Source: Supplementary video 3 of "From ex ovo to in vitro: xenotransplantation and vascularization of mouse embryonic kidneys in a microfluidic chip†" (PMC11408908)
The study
The authors build a small PDMS microfluidic chip that holds a mouse embryonic kidney in fibrin gel with added VEGF. They place it on the chorioallantoic membrane (CAM) of a chicken embryo grown outside its shell, and test whether the tissue can be vascularized there and the chip later moved to in vitro culture.

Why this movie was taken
It shows a kidney in chip Prototype B while on the CAM. This version has a porous membrane (30 µm pores) between the gel and the CAM; a middle gel channel is flanked by two channels of culture medium. Kidneys are wild-type CD1 mouse (E12.5 in the paper's chip experiments; age not stated for this movie). Chips went onto the CAM at chick day 9; the filming day is not stated. Single panel, bright-field, natural colour, no fluorescent marker. Printed labels with arrows appear in some frames; one marks the mouse embryonic kidney. Scale bar 100 µm. Frame interval and real duration are not stated; many frames are repeats.

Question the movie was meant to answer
Is there blood in or around the kidney in the chip, where, and does any of it move?

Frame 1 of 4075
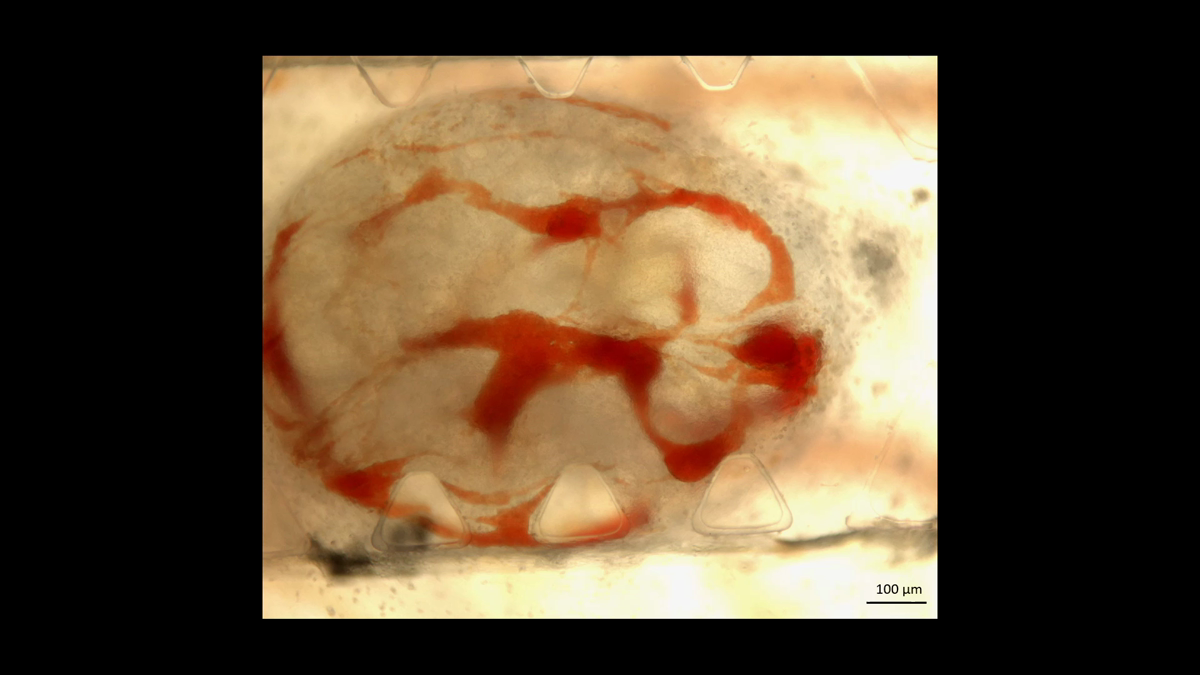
The mouse embryonic kidney fills the gel channel as a rounded explant nearly 1 mm across, and it already holds a great deal of blood, whose haemoglobin supplies the contrast. In a normal embryonic kidney, the ureteric bud branches into mesenchyme that forms nephrons, while endothelial cells build a plexus between these compartments and join the circulation. Explants in a dish lose that perfusion. Here the chick heart could restore it if CAM vessels cross the 30 µm pores, guided by VEGF and fibrin, and join the kidney's own endothelium.

Blood occupies connected tracks that curve around pale tissue lobules, as expected of vessels in the stroma between epithelial compartments. Thin tracks lie near the outer edge, but the central ones are irregular and reach roughly 70–90 µm wide, so they may be dilated, sinusoid-like vessels or pooled blood. More blood runs along the kidney's margin by the pillars; where it shows through the clear pillars, it must lie at another depth, possibly toward the CAM.

The volume suggests chick blood rather than leftover mouse cells, though bright-field cannot identify species or vessel lining. A single frame shows filling, not flow; the test is whether blood cells move, and in which tracks.

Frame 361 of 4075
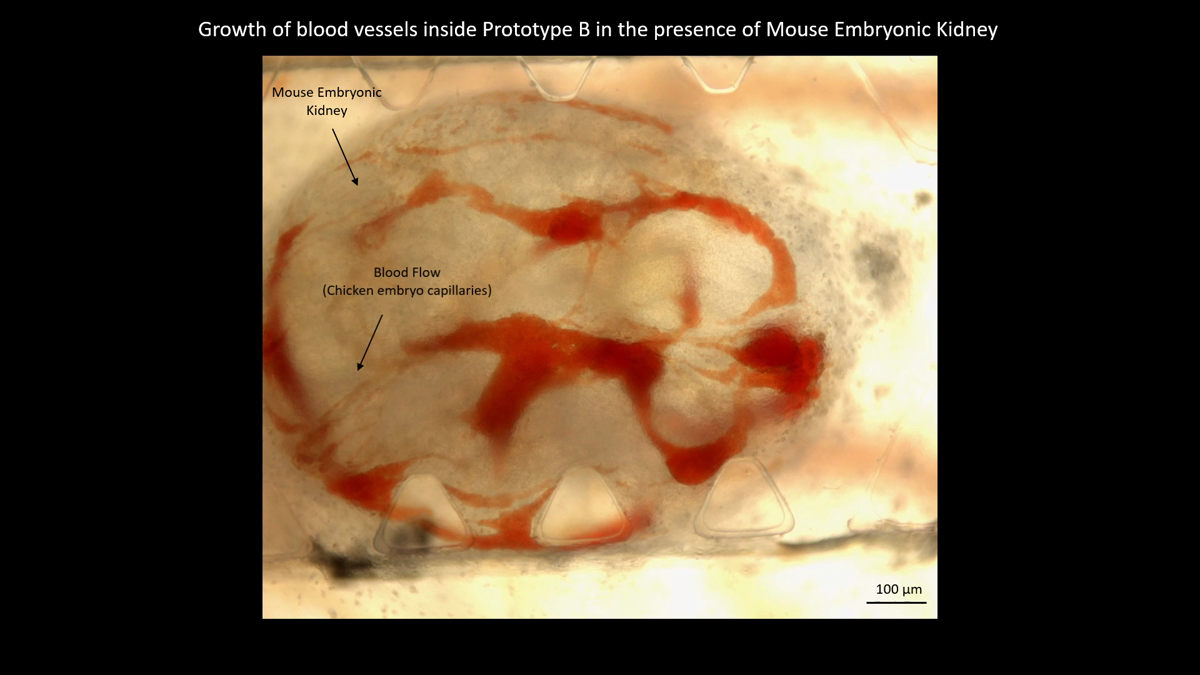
The kidney is perfused: red cells already stream through its finest vessels, while the wide central blood keeps its outline and texture. The authors' new label marks chick capillary flow in a faint, narrow track skirting a pale lobule, and there trains of cells and gaps travel from the kidney's side margin toward the central blood. The thin column lets passing cells show, and cells advancing steadily one way need a pressure difference, so this track must be connected at both ends, presumably to the CAM circulation and the chick heart.

Flow is not confined to the label. Just under the kidney's outer rim, two marginal capillaries carry cells toward each other and join into a broader stream that turns inward. Merging streams suggest drainage, as in a venule, though bright-field cannot tell vein from artery or chick endothelium from mouse.

Kidney, blood and pillars also shift together by about 6 µm, which is motion of the whole preparation, perhaps passed on from the living CAM, and not flow.

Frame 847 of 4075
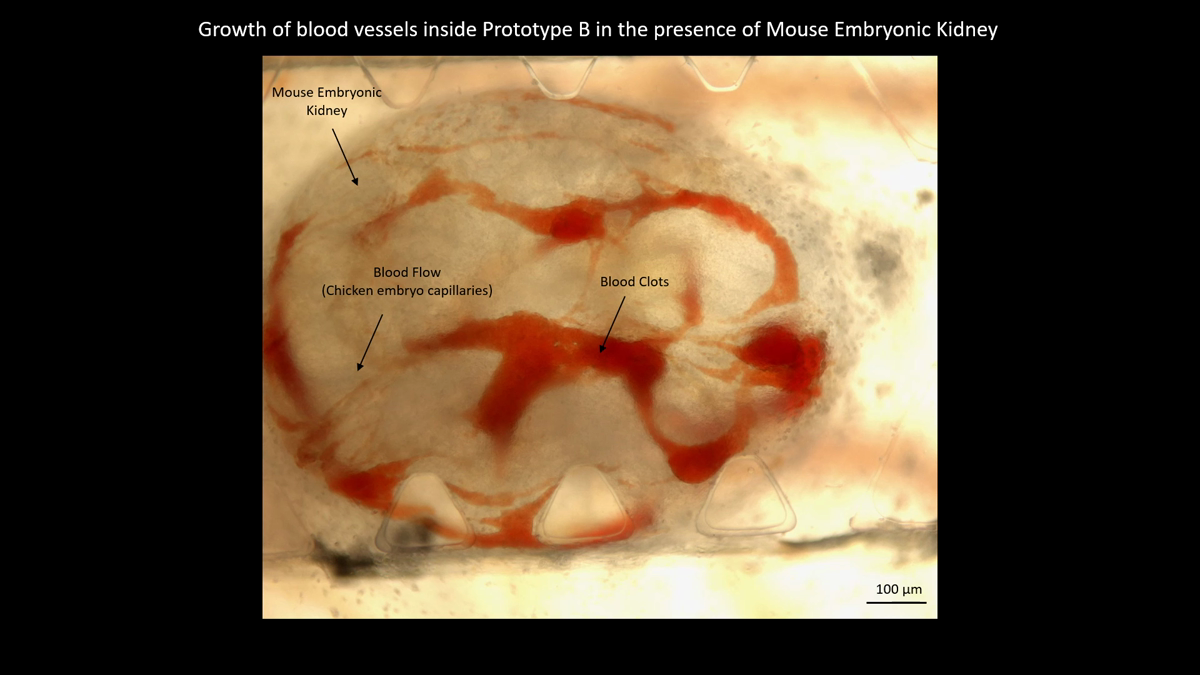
The kidney's broad central blood now reads as stalled rather than perfused, and the authors' new label calls its darkest stretch blood clots. Its outline, mottled texture and small pale gaps hold their places, and the limb that tapers between two lobules neither drains nor advances. No travelling texture appears in it, although the fine vessels nearby show theirs plainly; densely packed moving cells could still go unseen.

Clotting is plausible here. Blood entering wide, poorly drained spaces slows and packs, and where endothelium is incomplete, exposed tissue factor can generate thrombin; any thrombin left from setting the fibrin gel could add to this. Bright-field cannot show fibrin strands, so "clot" remains the authors' reading.

Being blood-filled is thus not the same as being perfused. Right beside the labelled clot, two thin parallel vessels crossing a small round lobule carry red cells in opposite directions, like a supply and return pair. The labelled track also keeps flowing toward the central blood. Much of the visible blood may deliver little oxygen, while barely visible capillaries do the transport.

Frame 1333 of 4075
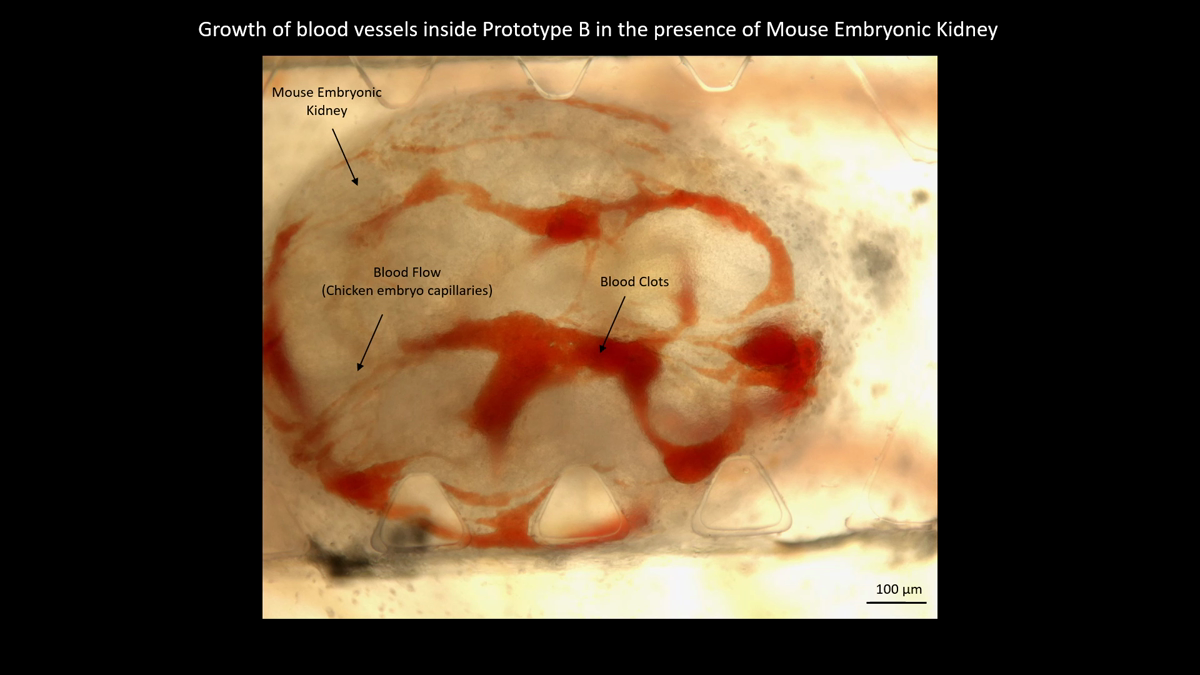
Red cells keep streaming along the kidney's labelled thin track, and the flow now resolves into a small branching circuit. One branch runs along the lobule's edge nearest the pillars toward the side margin, turns back across the lobule's end and joins the labelled track, which carries the merged stream toward the central blood. Cells cover roughly 85 µm per 100 movie frames in the branch but only about half that after the junction, where the vessel is probably wider. The real speed is unknown because the frame interval is not stated.

The changing clarity of the track's strands is what irregular trains of red cells and gaps produce as they pass, with small focus changes adding to it.

The central pool keeps its outline, pale specks and tapering limb relative to the lobules, and nothing travels within it, which adds support for stasis there. Kidney and pillars shift together by about 8 µm, so the CAM or embryo beneath is probably moving the whole chip; that movement is separate from the flow.

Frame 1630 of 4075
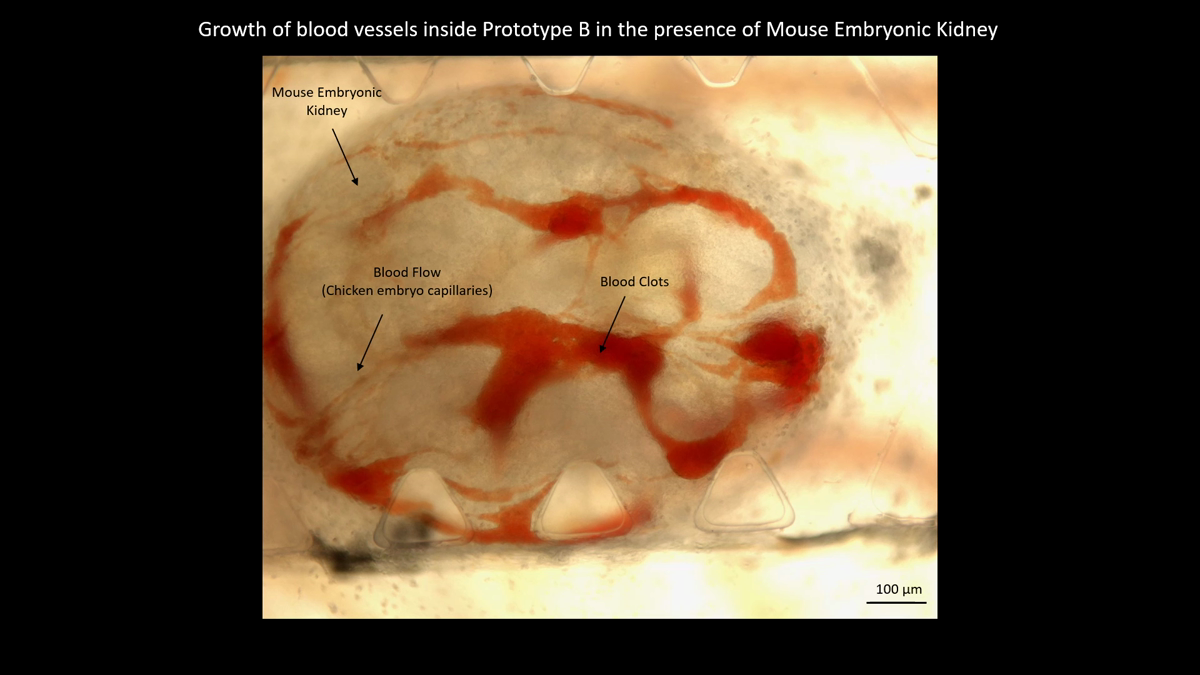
The kidney's small vessels remain perfused, with red cells moving in the same directions as before: along the labelled track toward the central blood, and inward from the outer rim where the two marginal capillaries merge. Direction does not reverse, as expected if a standing pressure difference between chick artery and vein drives the cells rather than the chip's jostling, which would push them to and fro.

The wide central pool, its pale specks and its tapering limb keep their places relative to the lobules, and no track visibly widens, empties or leaks. This fits stasis there, but cannot exclude packed cells sliding within a full lumen.

Kidney, blood and pillars are again displaced together, by roughly 8–9 µm. The preparation sways back and forth along one direction while a slower drift of about 7 µm builds up across it. The rigid pillars move too, so vessel pulsation within the explant cannot explain it; movement of the living embryo beneath or drift of the stage probably does.

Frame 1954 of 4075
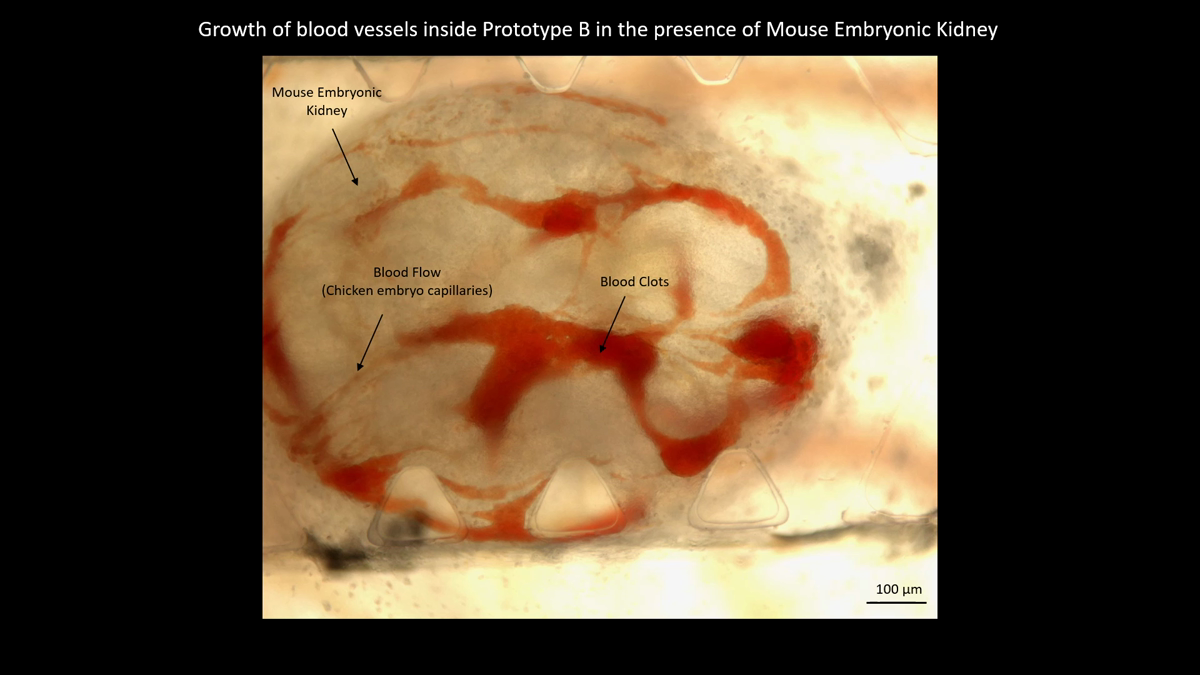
The kidney stays perfused through its fine vessels while its dense blood stays put. Red cells continue along the labelled track and its side branch, at about 70 µm per 100 movie frames in the branch, and the opposed pair beside the clot still runs both ways.

At the kidney's outer end, a dense, scalloped blood mass sits against the surrounding gel, with narrow blood-filled strands running from it between lobules toward the central pool. Nothing travels within the mass and its edge does not spread into the gel, which argues against active bleeding and against a brisk inflow there. It is more likely trapped or clotted blood, though flow hidden in such thick blood cannot be excluded.

Kidney, blood and pillars shift together by about 11 µm, partly by slow drift early in the interval and partly by a quicker 6 µm step late in it. An embryo movement or a bump to the preparation could cause the step. The explant keeps its place against the pillars, so the fibrin gel probably holds it firmly and little strain reaches its vessels.

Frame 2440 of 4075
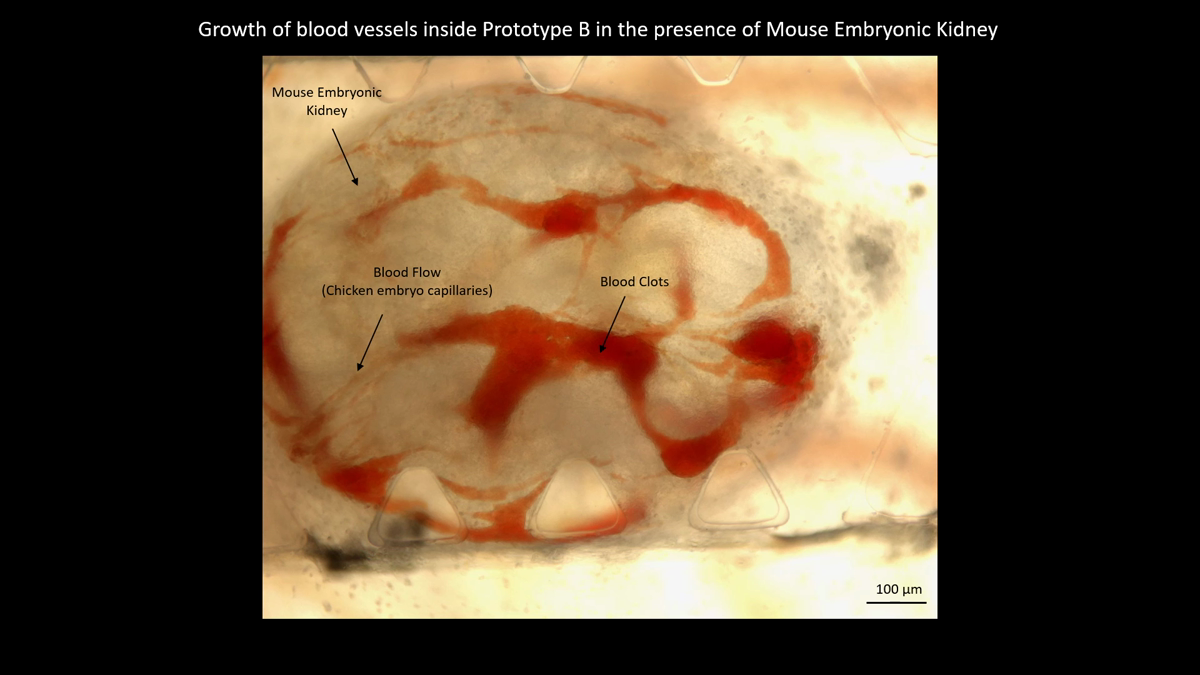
The kidney's blood also moves at its margin by the pillars. Cells travel through the mesh between the two pillars nearest the labelled track and on behind the nearer pillar toward the marginal blood, although the dense marginal blood itself shows no travelling cells. This makes the mesh, at least in part, a set of perfused vessels rather than a leak. Its straight boundary near the gel–medium interface holds, and the medium beyond stays clear, as expected if a vessel wall contains the blood, though bright-field shows no endothelium.

The labelled track and its side branch keep their direction. The branch is somewhat slower here, at about 65 µm per 100 movie frames. A small change in chick pressure, or in how cells divide between branches, could do that.

The central pool keeps its outline, pale specks and tapering limb, and no track fills, drains or sprouts. The preparation ends within about 2 µm of where it began but swings back and forth by about 6 µm in between, with kidney and pillars moving together.

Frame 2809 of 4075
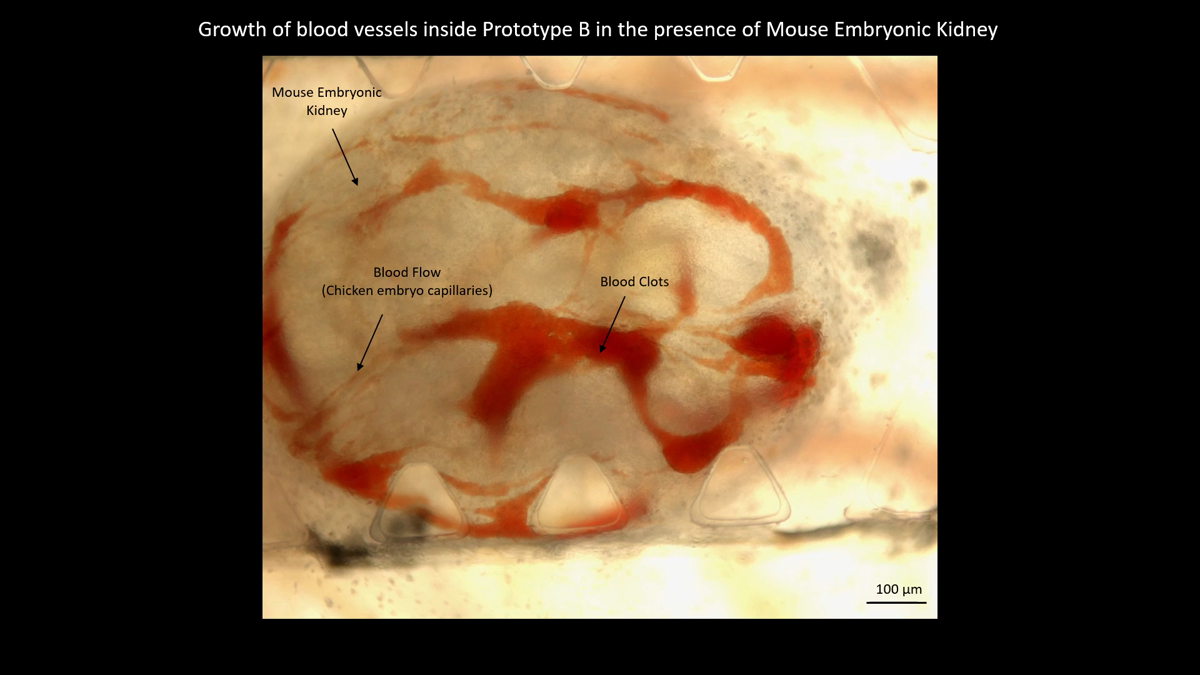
Red cells stream past the faint end of the kidney's tapering limb even though the limb itself stays still. From a spot close to that end, cells run two ways: one stream follows the lobule's edge to the side margin and on into the labelled track, and the other runs along the margin into the mesh between the pillars. Streams that part from one place suggest a feeding vessel, perhaps rising out of focus from the CAM below.

The limb shows no exchange with this flow. If it ends blind or is plugged, little pressure difference would drive blood through it, and cells would bypass it through the open capillaries. Stasis in the wide spaces and flow in the narrow ones can then exist side by side.

Between the two pillars, a thin blood-filled arc follows the lobule's edge, while the blood beside it splits around small pale islands, a form that resembles a capillary plexus, consistent with the movement through it. Kidney, blood and pillars are together displaced by about 7 µm, with no sign that the explant slides in its gel.

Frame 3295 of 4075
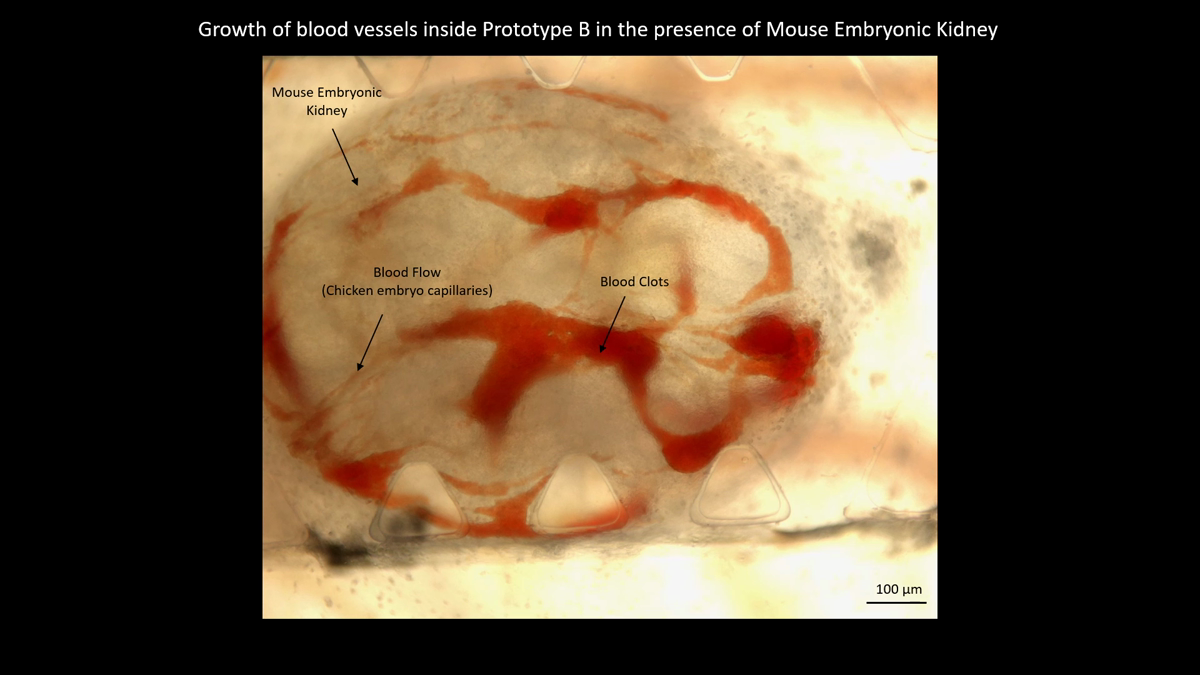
The kidney's capillaries keep carrying red cells around and across the pale lobules, while the central pool, its tapering limb and the mesh between the pillars keep their form. The strands of the labelled track change in clarity as uneven trains of cells pass, moving toward the central blood as before. The side branch crosses the end of the same lobule at about 80 µm per 100 movie frames. Whether it lies within the lobule or over its surface cannot be judged from one focal plane.

The pale lobules keep their size and show few vessels, as expected if they are largely epithelial or mesenchymal tissue with vessels running mainly around them. The lobule beside the labelled track is roughly 200 µm across, so its centre lies about 100 µm from the vessels at its edges. In other tissues, that is near the distance oxygen can diffuse from a perfused vessel. With the central blood apparently stalled, this lobule probably depends on the moving streams along its outer sides, plus diffusion through gel and medium.

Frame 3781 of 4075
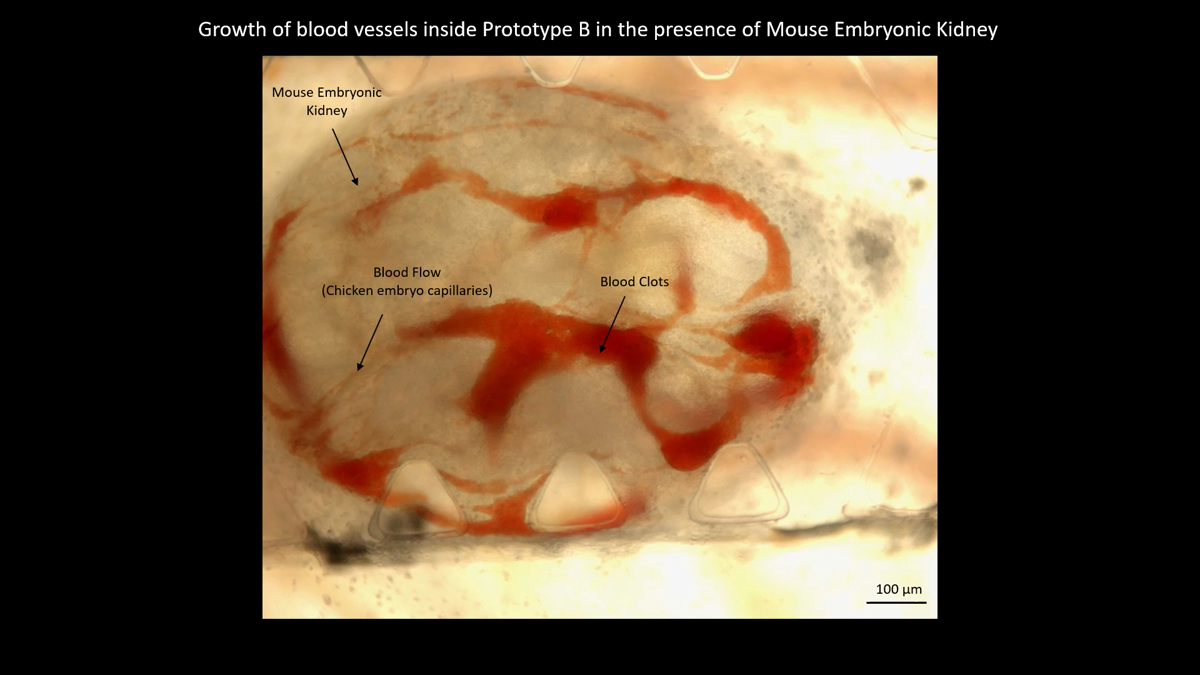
The kidney shows two lasting states of blood. Through its fine vessels red cells keep moving in unchanged directions: along the labelled track toward the central blood, inward from the outer rim, both ways in the pair beside the clot, and through a thin vessel at the edge of a larger blood track around the pale lobule near the outer end. The central pool, its pale specks and tapering limb show no travelling cells and hold their places, with no filling, draining or leakage.

The side branch of the labelled track runs at about 95 µm per 100 movie frames, a little faster than in the preceding intervals, so its supply has not been failing while filmed.

Kidney, blood and pillars drift together by up to about 7 µm before partly returning, which is motion of the preparation and not flow.

The frames therefore establish perfusion of narrow vessels and fit stasis in wide ones. Chick origin is the likely source of moving cells, since only the chick has a beating heart here, but species-specific endothelial labels are needed to show whose vessels line these tracks.

